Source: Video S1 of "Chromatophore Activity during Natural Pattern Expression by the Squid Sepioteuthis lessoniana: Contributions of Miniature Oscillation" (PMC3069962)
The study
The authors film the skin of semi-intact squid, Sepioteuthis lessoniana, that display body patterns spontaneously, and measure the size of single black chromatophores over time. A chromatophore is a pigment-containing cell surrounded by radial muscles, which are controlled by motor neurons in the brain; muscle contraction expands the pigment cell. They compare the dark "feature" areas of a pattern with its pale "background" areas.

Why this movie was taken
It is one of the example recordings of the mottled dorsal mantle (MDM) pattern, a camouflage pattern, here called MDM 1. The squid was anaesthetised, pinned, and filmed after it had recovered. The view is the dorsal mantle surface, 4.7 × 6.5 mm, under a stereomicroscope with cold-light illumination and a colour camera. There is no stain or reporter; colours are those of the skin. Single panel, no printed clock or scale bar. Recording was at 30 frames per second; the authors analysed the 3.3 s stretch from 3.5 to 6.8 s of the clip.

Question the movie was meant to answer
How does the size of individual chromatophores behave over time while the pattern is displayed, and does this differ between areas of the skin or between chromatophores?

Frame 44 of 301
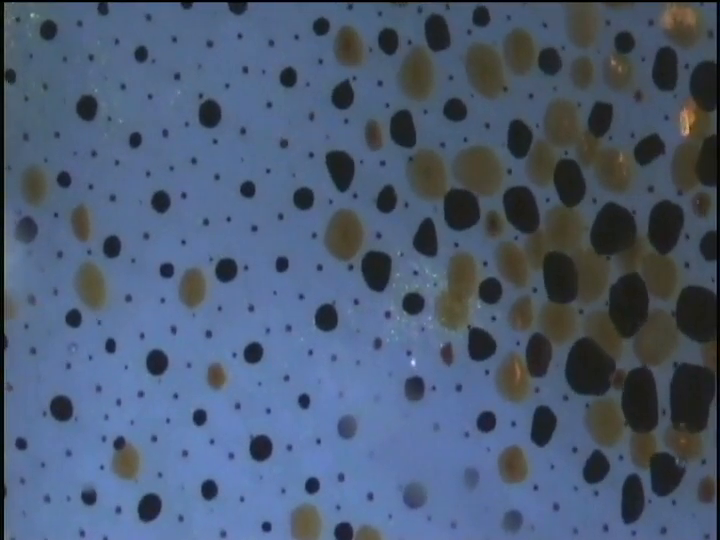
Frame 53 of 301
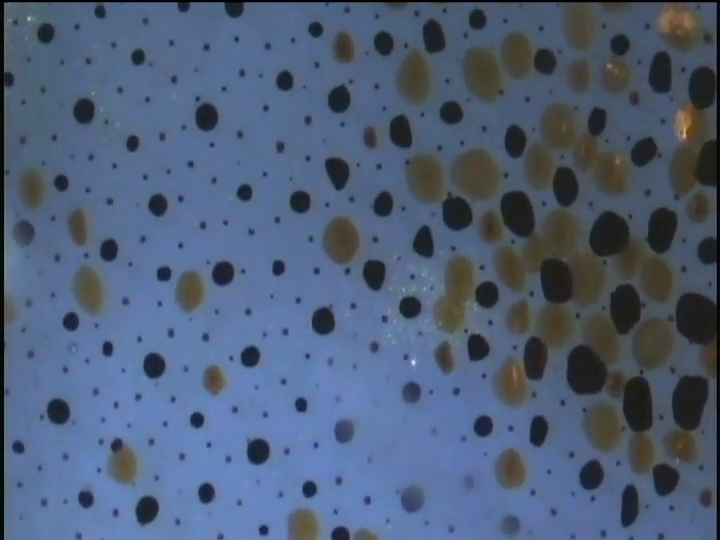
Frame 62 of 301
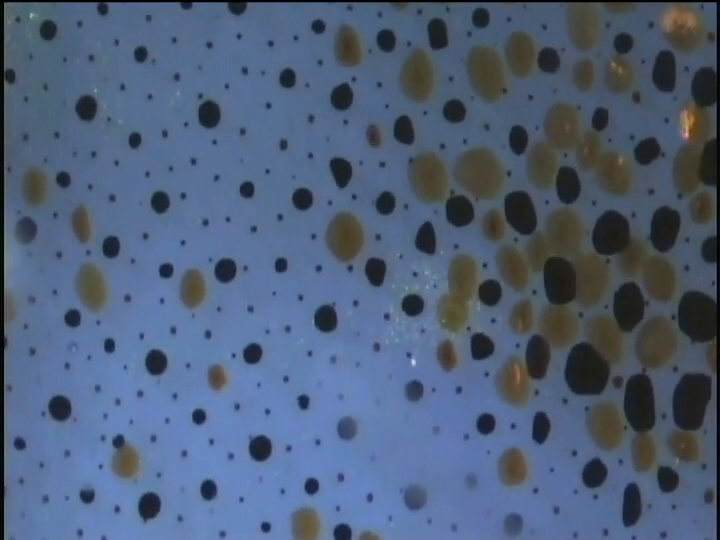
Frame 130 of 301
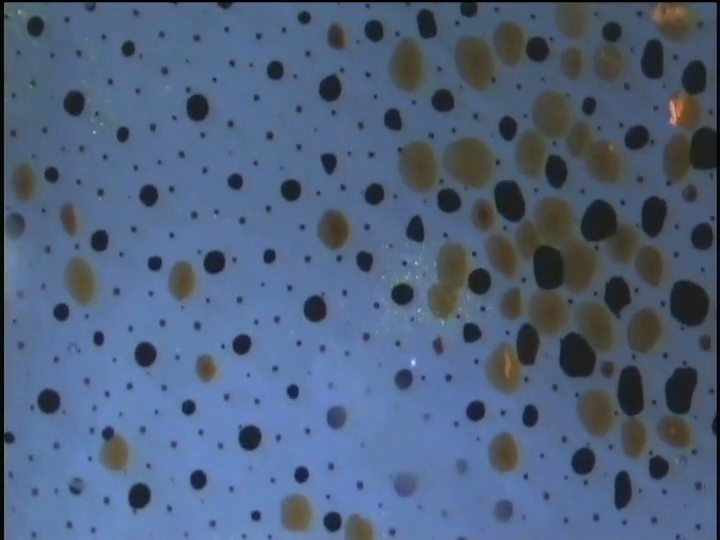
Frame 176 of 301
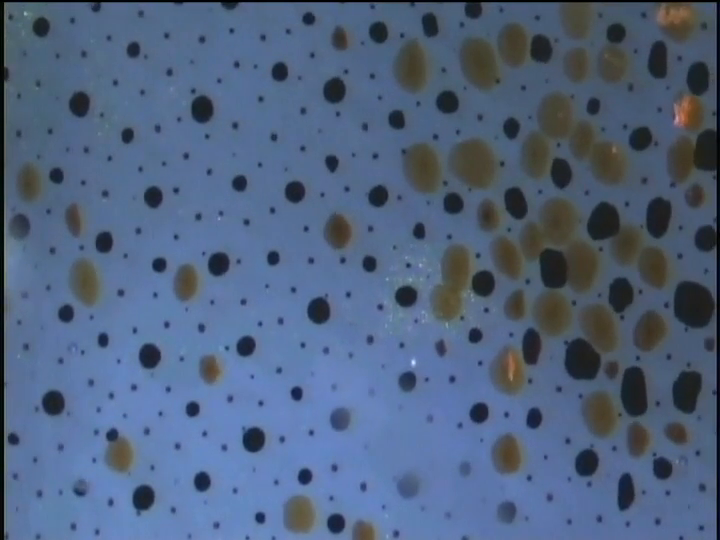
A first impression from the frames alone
Pulsing cells form overlapping synchronous groups, with one large polygon following two of them. Seen: the rectangle and an oval about 0.7 mm away rise and fall together, a deeper group does the same on a different schedule, and the polygon between them follows both (correlations in the summary). Inference: this fits overlapping motor units, with a cell whose different radial muscles belong to different units. Common input to separate motor neurons would look similar. If units overlap, spontaneous fluctuation could map innervation without electrodes.

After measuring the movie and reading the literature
Different edges of one cell follow different groups
In one patch of squid skin, neighbouring pigment cells flicker in partly overlapping groups, and 4 of 23 pulsing cells follow two groups with different parts of their edge in both of two clips.

A squid pigment cell is opened by a ring of radial muscles commanded from the brain. The reader saw two sets of cells pulsing on different schedules and a polygon following both, and guessed that motor fields overlap. No motor neuron was stimulated or recorded here, so the cause is untested.

The pulsing groups are real. Rectangle and oval rise and fall together (r=0.83, zero lag) in every third of the clip. Deeper cells form a looser set, mostly separate from the oval, though the separation weakens late. The polygon carries both signals (partial r 0.63 and 0.81).

The reader's sharper test was whether different edges follow different groups. In the polygon, the left edge follows the oval and the right edge the deep group. I then counted. In movie 1, 5 of 23 pulsing cells follow both groups with different edges, beyond all circular shifts; 4 of 23 do so in both clips. Eighteen of 23 do not pass, and only the polygon has near-opposite edges in both clips. So this is a property of a few cells, including the rectangle itself.

Passive pull is the main mechanical rival. Across 69 clear resting dots, the skin moves with the groups by at most 0.35-0.59 px per SD, against 0.8-1.3 px for the strongest edges. That makes pull an incomplete account, not an excluded one. One of 6 quiet cells also passed the edge-only test.

Video S2 shows the same skin. The 29-cell correlation matrix agrees between clips (0.69) about as well as halves of one clip do (0.74, 0.65), and survives removal of distance. Edge maps of the same cell agree (median 0.86, against 0.09 for different cells), but fixed cell mechanics could give part of that, and an earlier, stricter test passed only 2 of 5 cells. S3 could not be tested.

The source paper maps synchronous groups in this clip (Fig. 3B), treats cells as wholes, and says groups were not fixed. Hard r>0.8 links do change, yet most are lost even within one clip. Figures 2 and 5, opened last, add frequencies and loss of flicker after denervation.

The idea is in print: a 2026 eLife paper shows cells shared between overlapping units by radial slices in two other species, with patch-clamp support. It warns that shared upstream drive can merge units, which probably matters here.

What remains is a small new case: another species, a displayed pattern, one animal, one field, and some persistence between two clips. Stimulating single axons while filming the polygon's edges would decide.

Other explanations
1. Common upstream drive to several motor neurons (about 50% that it contributes; it can coexist). FOR: deep group only 0.4-0.8, late rise of 27-44, and the eLife authors' warning that shared drive fakes units. AGAINST: does not by itself give different edges different signals. Needed test, not possible here: single-axon stimulation.
2. Passive pull by neighbours (about 15% as the main cause). FOR: preferred edges often face the group; of 69 resting dots clear of dark cells, some move up to 0.35 px (A) and 0.59 px (B) per SD, 95th percentile 0.22 and 0.32, so the skin does move with the groups. AGAINST: edge effects of 0.8-1.3 px exceed these; quiet cells 43, 46, 64 move at most 0.05 px.
3. Fixed cell mechanics (about 15% for the repeat of edge maps in general): an edge that always moves most would repeat between clips whatever the drive, and could explain part of the same-cell median r=0.86 v 0.09 between different cells, n=23. AGAINST, for the shared cells: their maps for A and B differ within one cell.
4. Registration or threshold artefact (under 5%): settings do not matter, but 1 of 6 quiet cells passed the edge-only test.
5. Random membership (under 5% for the tested pairs): thirds and clips agree; exception 21-36 (0.89 v 0.26).

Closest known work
Nearest: PMC13345625 (eLife 2026, opened and read in part). SAME: radial slices, spontaneous flicker, cells contributing slices to two overlapping units, one-sided expansion confirmed by motor-neuron patch clamp. DIFFERS: Euprymna and Sepia; low-activity conditions advised; in the passages read, no same-cell comparison between two displays.
PMC12303566 (eLife 2025, opened, keyword passages): same slice tool and putative motor units; other species.
PMC10322717 (Nature 2023, opened, keyword passages): large cuttlefish pattern components reorganise between trials; a different scale, and it cautions against stable groups.
PMC3069962 (source, read in full): whole-cell synchronous groups.
Reiter 2018, Florey 1969, Dubas & Boyle 1985: seen only as cited.
LEFT AS NEW: a Sepioteuthis example during a displayed pattern (4 of 23 cells), and graded persistence between two clips of one field.

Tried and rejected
NMF with 3-4 parts: number of parts weakly set (about three PCA components exceed the shift null), not used as a unit count. Cross-clip edge test with single-cell signals: 3 of 5 failed. 'Opposite edges' as a general claim: dropped, since only 33 is near-opposite in both clips. 'Follows both' alone: too lenient in movie 2, where 10 of 27 pulsing cells and quiet cell 43 pass. Background-cell correlations do not repeat (r=0.16). S1 and S2 being the same stretch: no strong match at any lag (max 0.43, one cell). Cell 64 in movie 2 has an implausible 24% variation with no edge modulation, probably a tracking fault, and is not used as evidence. Shift-null p-values bottom out at 0.007-0.008, so p<0.01 means that no shift matched.

